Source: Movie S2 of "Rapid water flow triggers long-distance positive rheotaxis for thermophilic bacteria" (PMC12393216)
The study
The authors film the heat-loving, non-flagellated, rod-shaped bacterium Thermus thermophilus on glass in a heated flow chamber, and test how water flow, nutrients and the type IV pilus machinery affect its surface movement.

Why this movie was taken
It is part of the basic description of wild-type cells (strain HB8) under flow. Cells attached to BSA-coated glass are in nutrient-free buffer at 70°C. Single panel, dark-field microscopy, no fluorescent marker: cells appear bright on black. The label reads "Flow off" at first; flow is applied from the right at 1 min ("Flow on", blue arrows pointing left), about 40 µm/s near the glass. In the latter half, automatic TrackMate tracks are overlaid, coloured from grey to yellow by mean rate of directional change. The printed clock, read as min:s, is 00:00 in the first frame and 06:03 in the last; the methods give 1-s resolution for imaging. Scale bar 30 µm.

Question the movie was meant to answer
Does the position, orientation or movement of surface-attached cells change when water flow is applied, and if so how, and do all cells behave alike?

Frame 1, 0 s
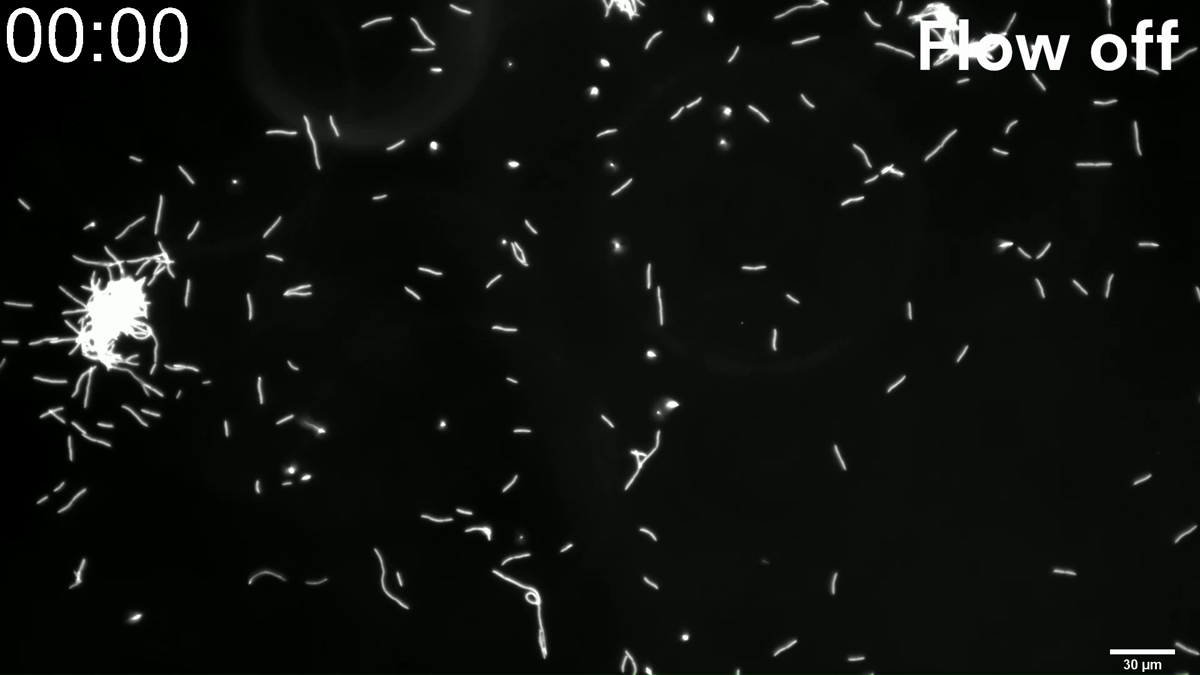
Thermus thermophilus HB8 has no flagella, so its surface movement depends on type IV pili. From other work, these pili emerge mainly near the cell poles. Extension ATPases polymerise pilin into a fibre, its tip sticks to a surface, and retraction ATPases disassemble it from the base, hauling the cell forward. With pili at both poles, a rod can be pulled lengthwise either way, or held upright on one pole. The nutrient-free buffer makes growth an unlikely source of displacement over six minutes, while 70 °C keeps the motors near their working temperature. The experiment asks whether flow drag merely pushes or reorients these cells, or whether they adjust their pilus-driven movement to it.

Before flow, most cells lie flat on the BSA-coated glass as separate rods, several micrometres to over ten long, with no shared orientation. A few longer, bent or looped filaments are probably chains or undivided cells. Compact bright spots are probably rods standing on one pole, and one with a blurred tail looks tilted out of focus. Other cells are packed into clumps, the largest fringed by radiating rods, so cell-cell contacts may hold some back. This random arrangement is the baseline; a single frame cannot show which cells are moving.

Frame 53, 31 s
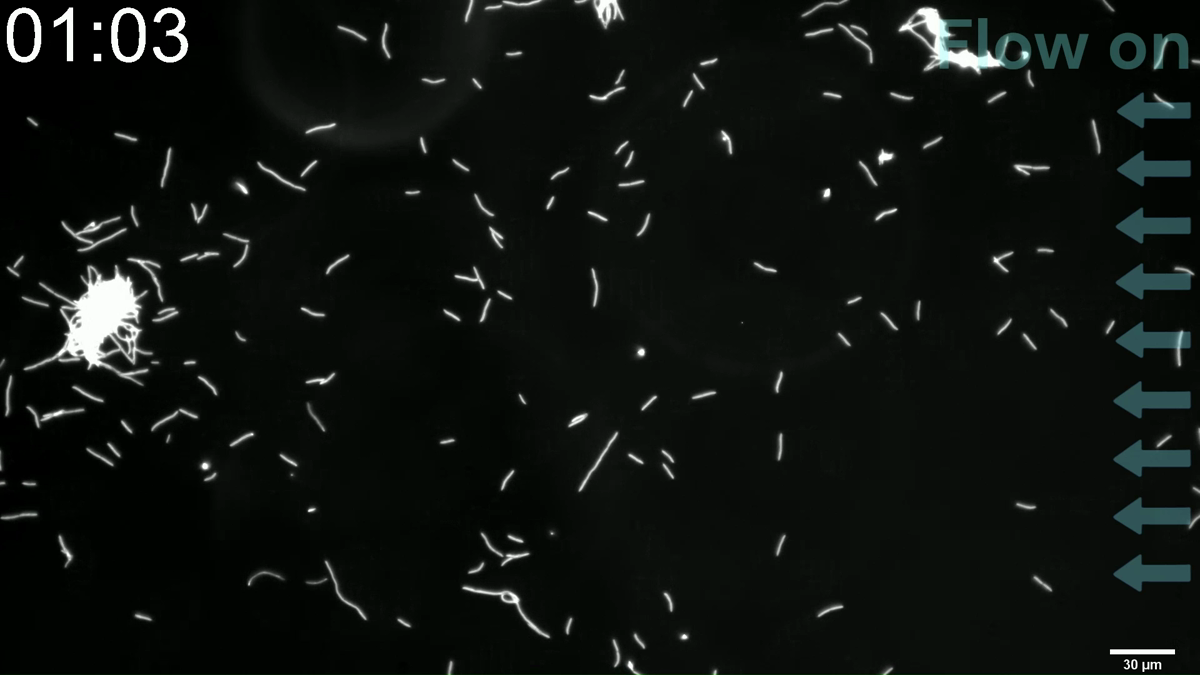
In still buffer, the cells are already crawling actively in many directions, as expected if each is pulled by its own pili extending, gripping and retracting. Neighbouring rods separate, cross and turn. One long rod upstream of the large clump travels roughly 20 µm net in the first minute, and the looped filament shifts about 10 µm. The crawling is not evenly spread: flat rods lying across the coming flow lean toward what will be downstream, 18 of 26 shifting more than 5 µm that way and only 3 the other. A weak residual current could add that lean, but alone it would not explain such varied paths, especially as one curved cell near that filament hardly moves. That cell may be firmly stuck or lack working pili.

Many upright cells come down before flow starts: compact bright spots fall from about eleven to about four, and the tilted cell ends up lying flat. Probably pili along a pole catch the glass and pull the body down, though passive tipping is possible. The large clump stays together while its fringe rearranges, so contacts there are not permanent.

By 01:03 flow has only just begun; rods still point every way, so no clear response is visible yet.

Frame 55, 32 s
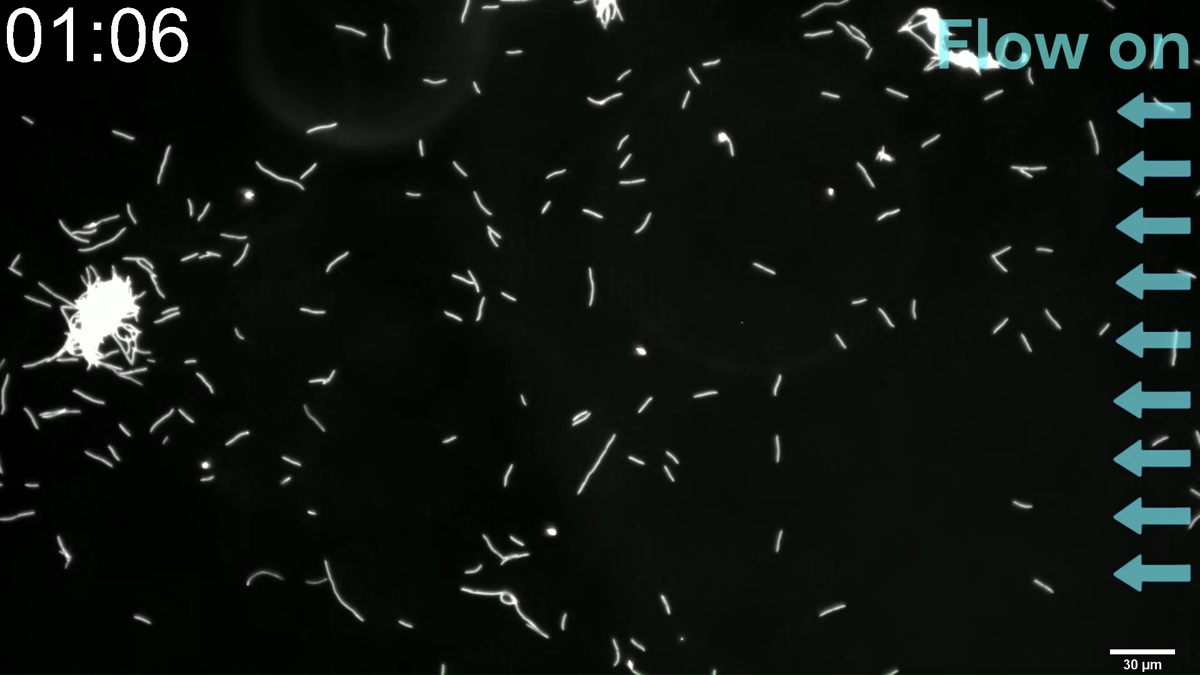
Flow has just begun, and it has not swept the attached rods away or aligned them. Within three seconds, many rods on the upstream side shift about 1-3 µm downstream, including several lying diagonal or crosswise to the current. Crosswise rods average about 0.8 µm, however, only slightly above their steps of about 0.5 µm before flow, so most of this continues earlier movement and any extra push from drag is small. One short rod moves about 2 µm upstream, others elsewhere also move against the flow, and the large clump holds its place, so this is not stage drift. The shifts are far smaller than the roughly 120 µm that water near the glass would travel, so these cells remain anchored, probably by their pili.

Above the large clump, a tilted cell becomes a compact bright spot, and a second bright spot replaces a faint speck near the looped filament. These cells are probably standing up on one pole, so the earlier trend toward lying flat is not one-way. Drag or polar attachment could tip them upright.

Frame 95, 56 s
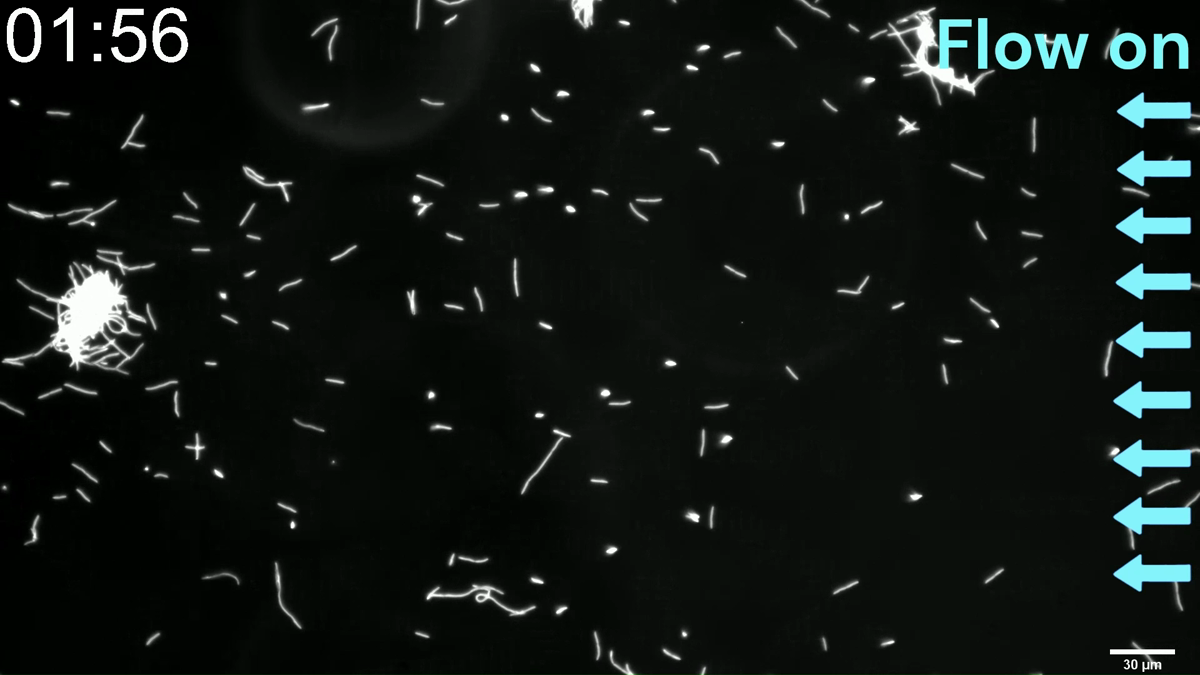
The attached population is splitting into two postures as flow continues. Many rods have lifted onto one pole: compact, bright, often short-tailed spots rise from about five to about twenty-five, mostly after 01:31, and by 01:51 many of their tails lie along the flow. Drag acts almost at once, so this gradual rise suggests that pili first have to rearrange their grip, perhaps by releasing one pole. Passive tipping remains possible. In other work on this species, standing upright is the first step of the upstream response (PMC12024867).

Long, flat cells move downstream. The long diagonal rod travels about 23 µm, and several crosswise rods shift sideways without swinging into line. At roughly 0.5 µm/s, far below the water speed, they are probably slipping on tethers that detach and reattach. The large clump shifts about 8 µm. The curved cell that hardly moved before flow now slides nearly 20 µm, so it was not firmly stuck; poor pilus activity still fits.

In contrast, a minority already moves upstream: 13 of 110 tracked cells gain 10-30 µm, mostly compact ones, while 40 slip more than 10 µm. Drag cannot explain the upstream steps; pilus retraction could.

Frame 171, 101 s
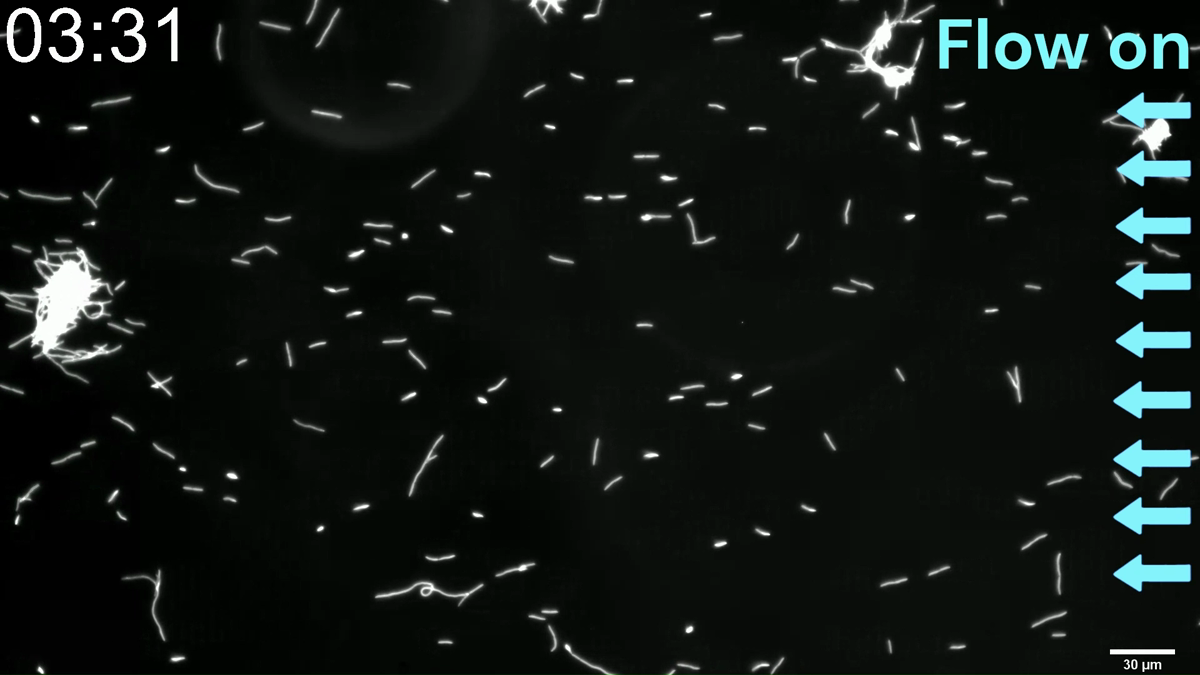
Two-way movement now dominates the field. About 55 of 128 tracked cells gain more than 10 µm against the current while about 40 slip as far downstream, so flow does not simply carry the population along. Most climbers are short and lie near the flow axis, as tilted or compact cells; one just upstream of the large clump advances step by step about 60 µm, at roughly 0.6 µm/s. Probably each is held by one pole, the current swings its free end downstream like a weathervane, and pili at the anchored pole extend and retract against the drag. The share of cells lying within 30° of the flow rises from just over half to more than three quarters, which fits this idea, although the pili themselves are invisible.

Long, flat cells still slip downstream without aligning: the diagonal rod travels about 55 µm, the looped filament about 25 µm, and the curved cell about 35 µm. A long bent rod behind the curved cell covers about 60 µm, runs into it by about 02:43 and then slips with it. Their drag may outweigh their pili, or opposing poles may pull against each other. One flat cell downstream of the diagonal rod stays fixed, probably firmly stuck, so responses clearly differ.

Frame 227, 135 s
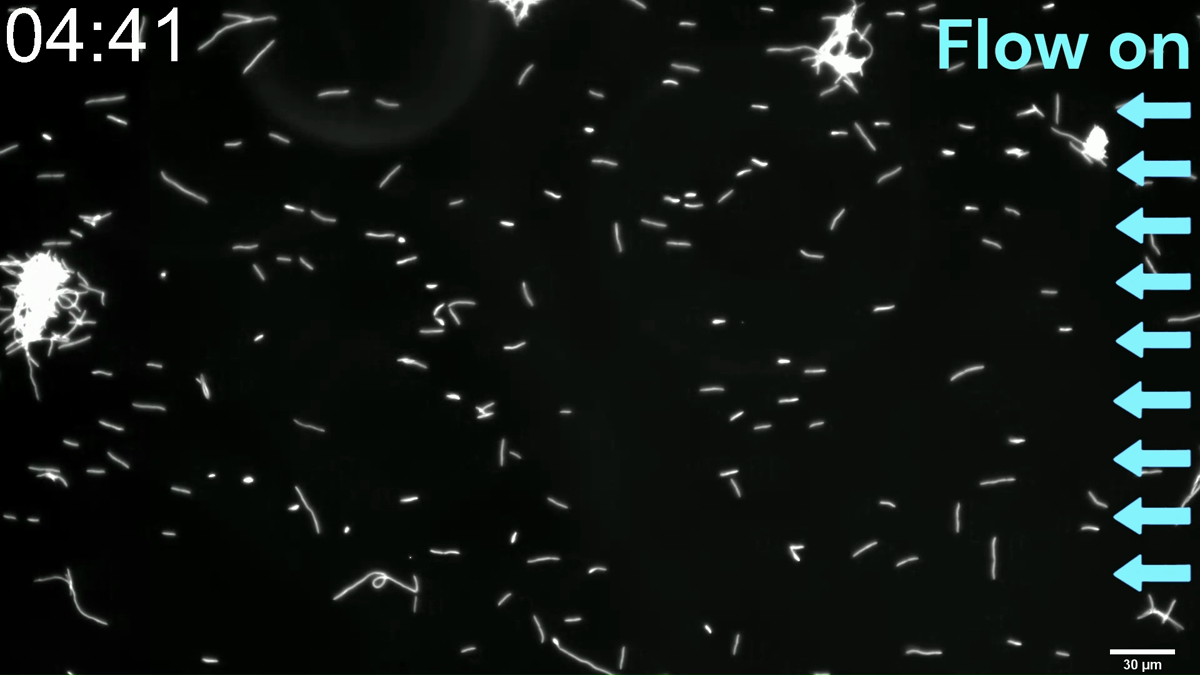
The split persists across the whole field: about 53 of 130 tracked cells gain more than 10 µm upstream and about 37 slip as far downstream. A compact cell beside the large clump creeps about 15-20 µm against the current. Two others below it advance roughly 13 and 8 µm, at about 0.1-0.2 µm/s. One of these lengthens into a short, tilted rod, then becomes compact again while still gaining ground. Upstream movement therefore does not require a fixed upright posture; its body probably pivots about one pole while pili there keep retracting.

The long diagonal rod slips another 55 µm or so downstream. Its upper end outruns its lower end, so it swings through crosswise to lean the other way, as if the lower end held the glass more firmly. The looped filament drifts about 22 µm and the clumps about 10-28 µm, so adhesion slows them without fixing them. Opposing pulls from many pili may cancel, leaving drag to set their direction. The flat cell noted earlier still stays put, so firm sticking remains likely.

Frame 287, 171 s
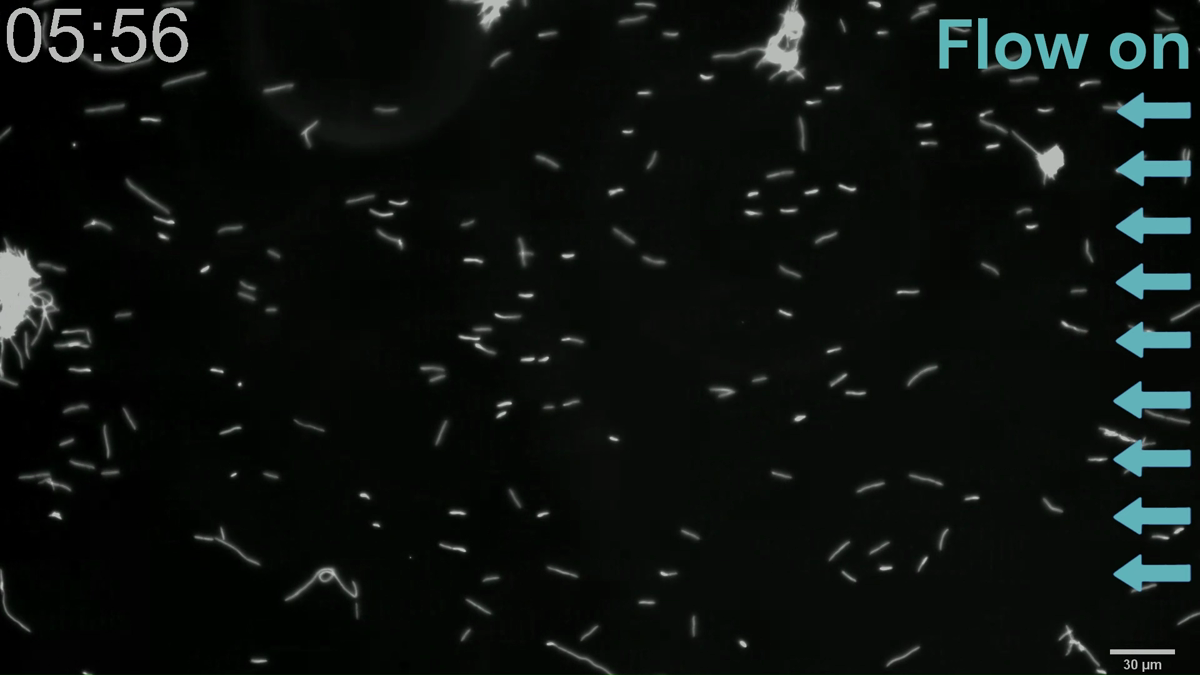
Separating neighbours now show that a cell's orientation to the current, not just standing upright, goes with its direction of travel. Two rods lying together upstream of the large clump part around 05:18. One then swings into line with the flow and crawls about 20 µm upstream, at roughly 0.5 µm/s, while its partner stays crosswise and slips a similar distance downstream. A third rod, nearly flow-aligned at first, barely moves until it pivots crosswise, then slips about 15 µm. Probably an aligned cell holds on by its upstream pole, so retraction there directly opposes drag, as proposed for upstream twitching in Pseudomonas aeruginosa. In a crosswise cell, polar pili would pull mostly across the current while drag on its long side is greater.

Length matters too. Flow-aligned cells that look shorter than about 12 µm gain ground about four times in five; aligned cells longer than that mostly hold level or slip, and long crosswise cells almost always slip. Tilt may shorten some of the climbers in view.

The clumps and looped filament keep slipping downstream by about 10-26 µm, and the stuck flat cell stays put. The final dimming is a video fade, not a change in the cells.

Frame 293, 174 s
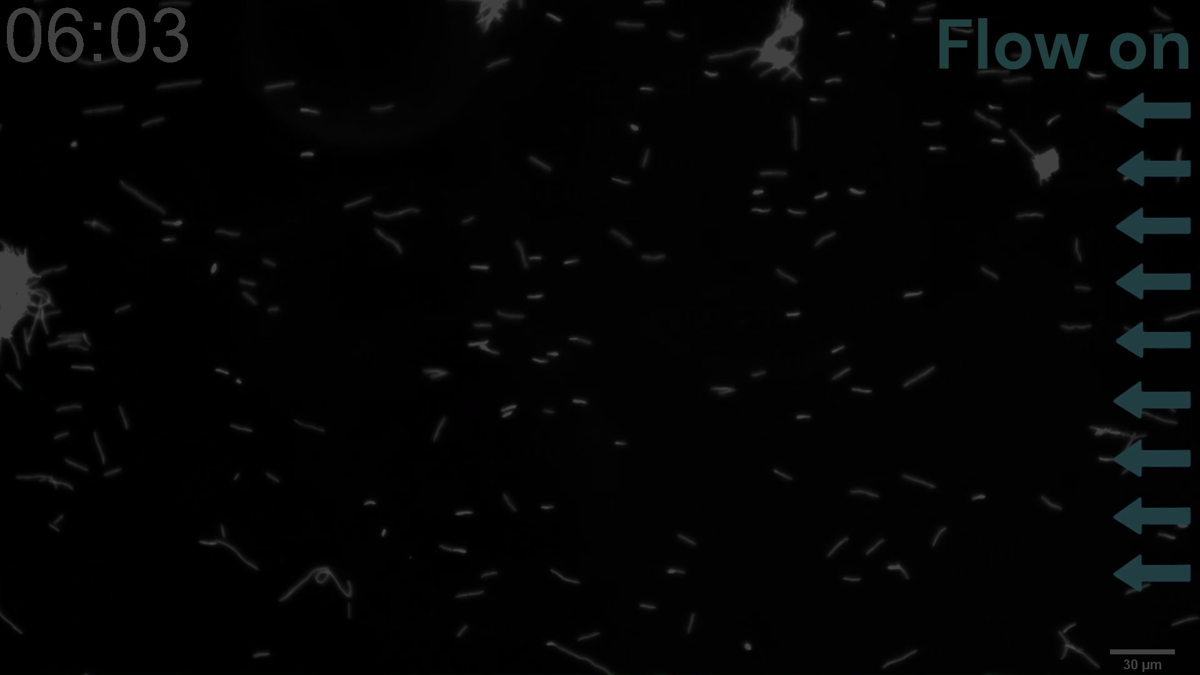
The weathervane idea gets its clearest support yet from one rod near the upstream edge of the field. It lies diagonally and briefly turns steeper, then its downstream end swings several micrometres into line with the flow by 06:01, while its upstream end hardly moves. Probably pili at that pole hold the glass and drag turns the rest of the body.

Short, flow-aligned cells across the middle of the field, many in loose groups, gain about 3-5 µm upstream in seven seconds, or 0.4-0.7 µm/s. Such similar advances suggest that the current supplies a shared direction while each cell's pili do the pulling. Crosswise rods, long flat cells and the small tailed clump instead slip about 2-5 µm downstream, so the population remains divided to the end.

Contacts stay changeable: two short cells below the tailed clump come together end to end, while a V-shaped pair elsewhere appears to part. Motors therefore still work after five minutes of flow without added nutrients, presumably on stored energy.

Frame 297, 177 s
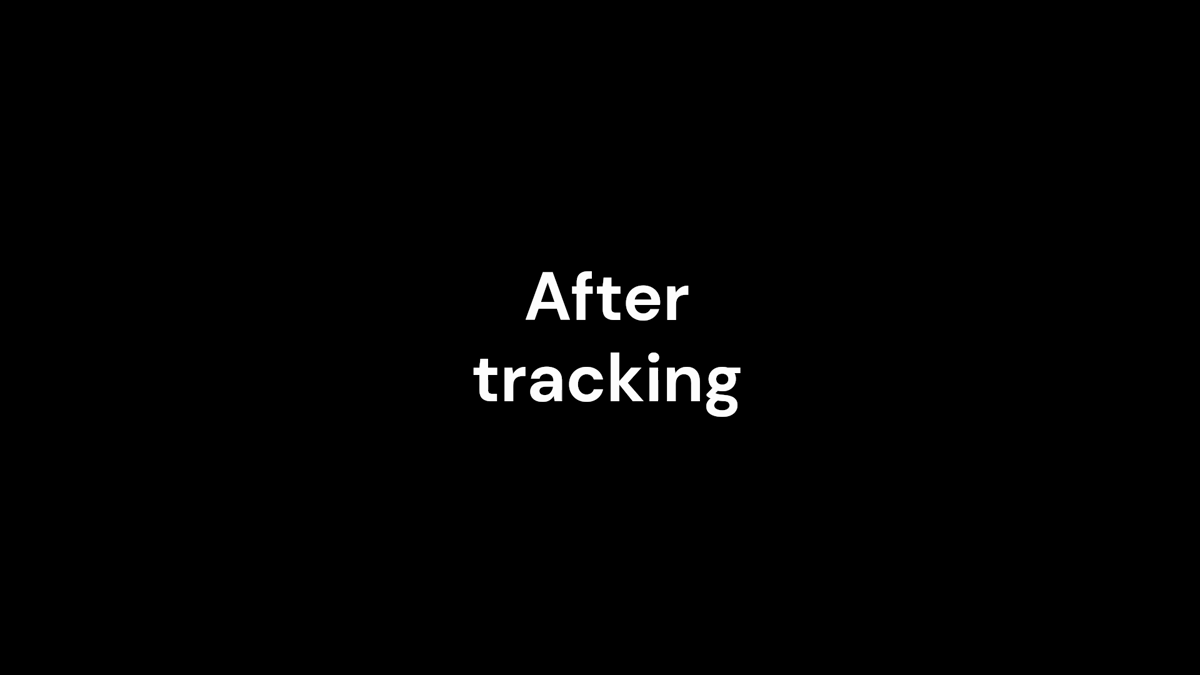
The cells are out of view behind a title card, so this interval adds nothing about their behaviour; the last cells seen, at 06:03, were still divided between flow-aligned rods gaining ground upstream and long or crosswise ones slipping downstream.

The tracked section coming next can test that reading across many cells, because the rate of directional change reflects how steadily each cell is pulled. In still buffer, pili competing at different poles should make paths turn often. Under flow, a cell held by its upstream pole should run straighter, since drag keeps its body in line while those pili retract. Passive slipping could be just as straight, however, so a low turning rate points to pilus-driven movement only when the path leads upstream. Nearly fixed cells may score high simply because tiny wobbles count as turns, and pivoting can shift a cell's tracked centre without any real crawling.

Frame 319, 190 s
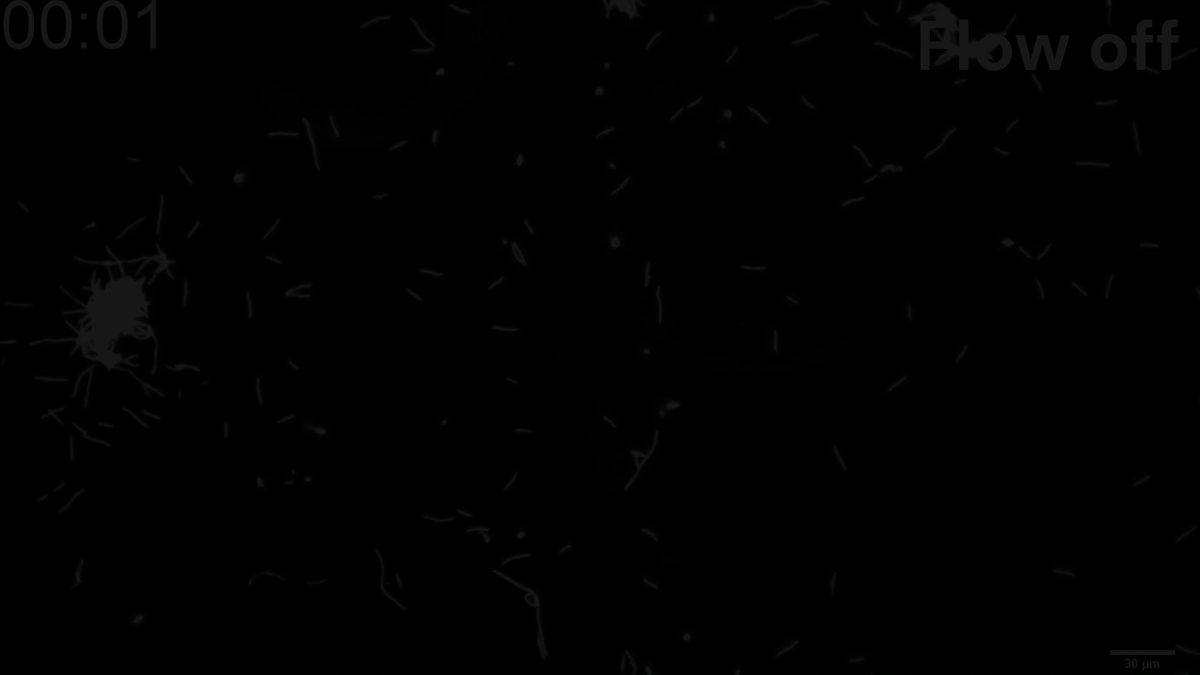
These are the same cells back at 00:01 in still buffer, so their random orientations and flat postures are the recording restarting, not a recovery after flow stopped. The large clump with its fringe of rods, the looped filament and the scattered upright or tilted cells match the opening baseline. The replay therefore measures the same responses again and is not an independent repeat. The dimness is a fade-in.

No tracks are visible yet, so nothing can be said about turning rates. The starting state is still informative: neighbouring rods point lengthwise, diagonally and crosswise to the coming current, with no shared upstream-facing pole. Any common direction seen later must therefore develop after flow begins, probably as drag swings cells around whichever pole their pili hold. The minute before flow will give each tracked cell its own control for that change.

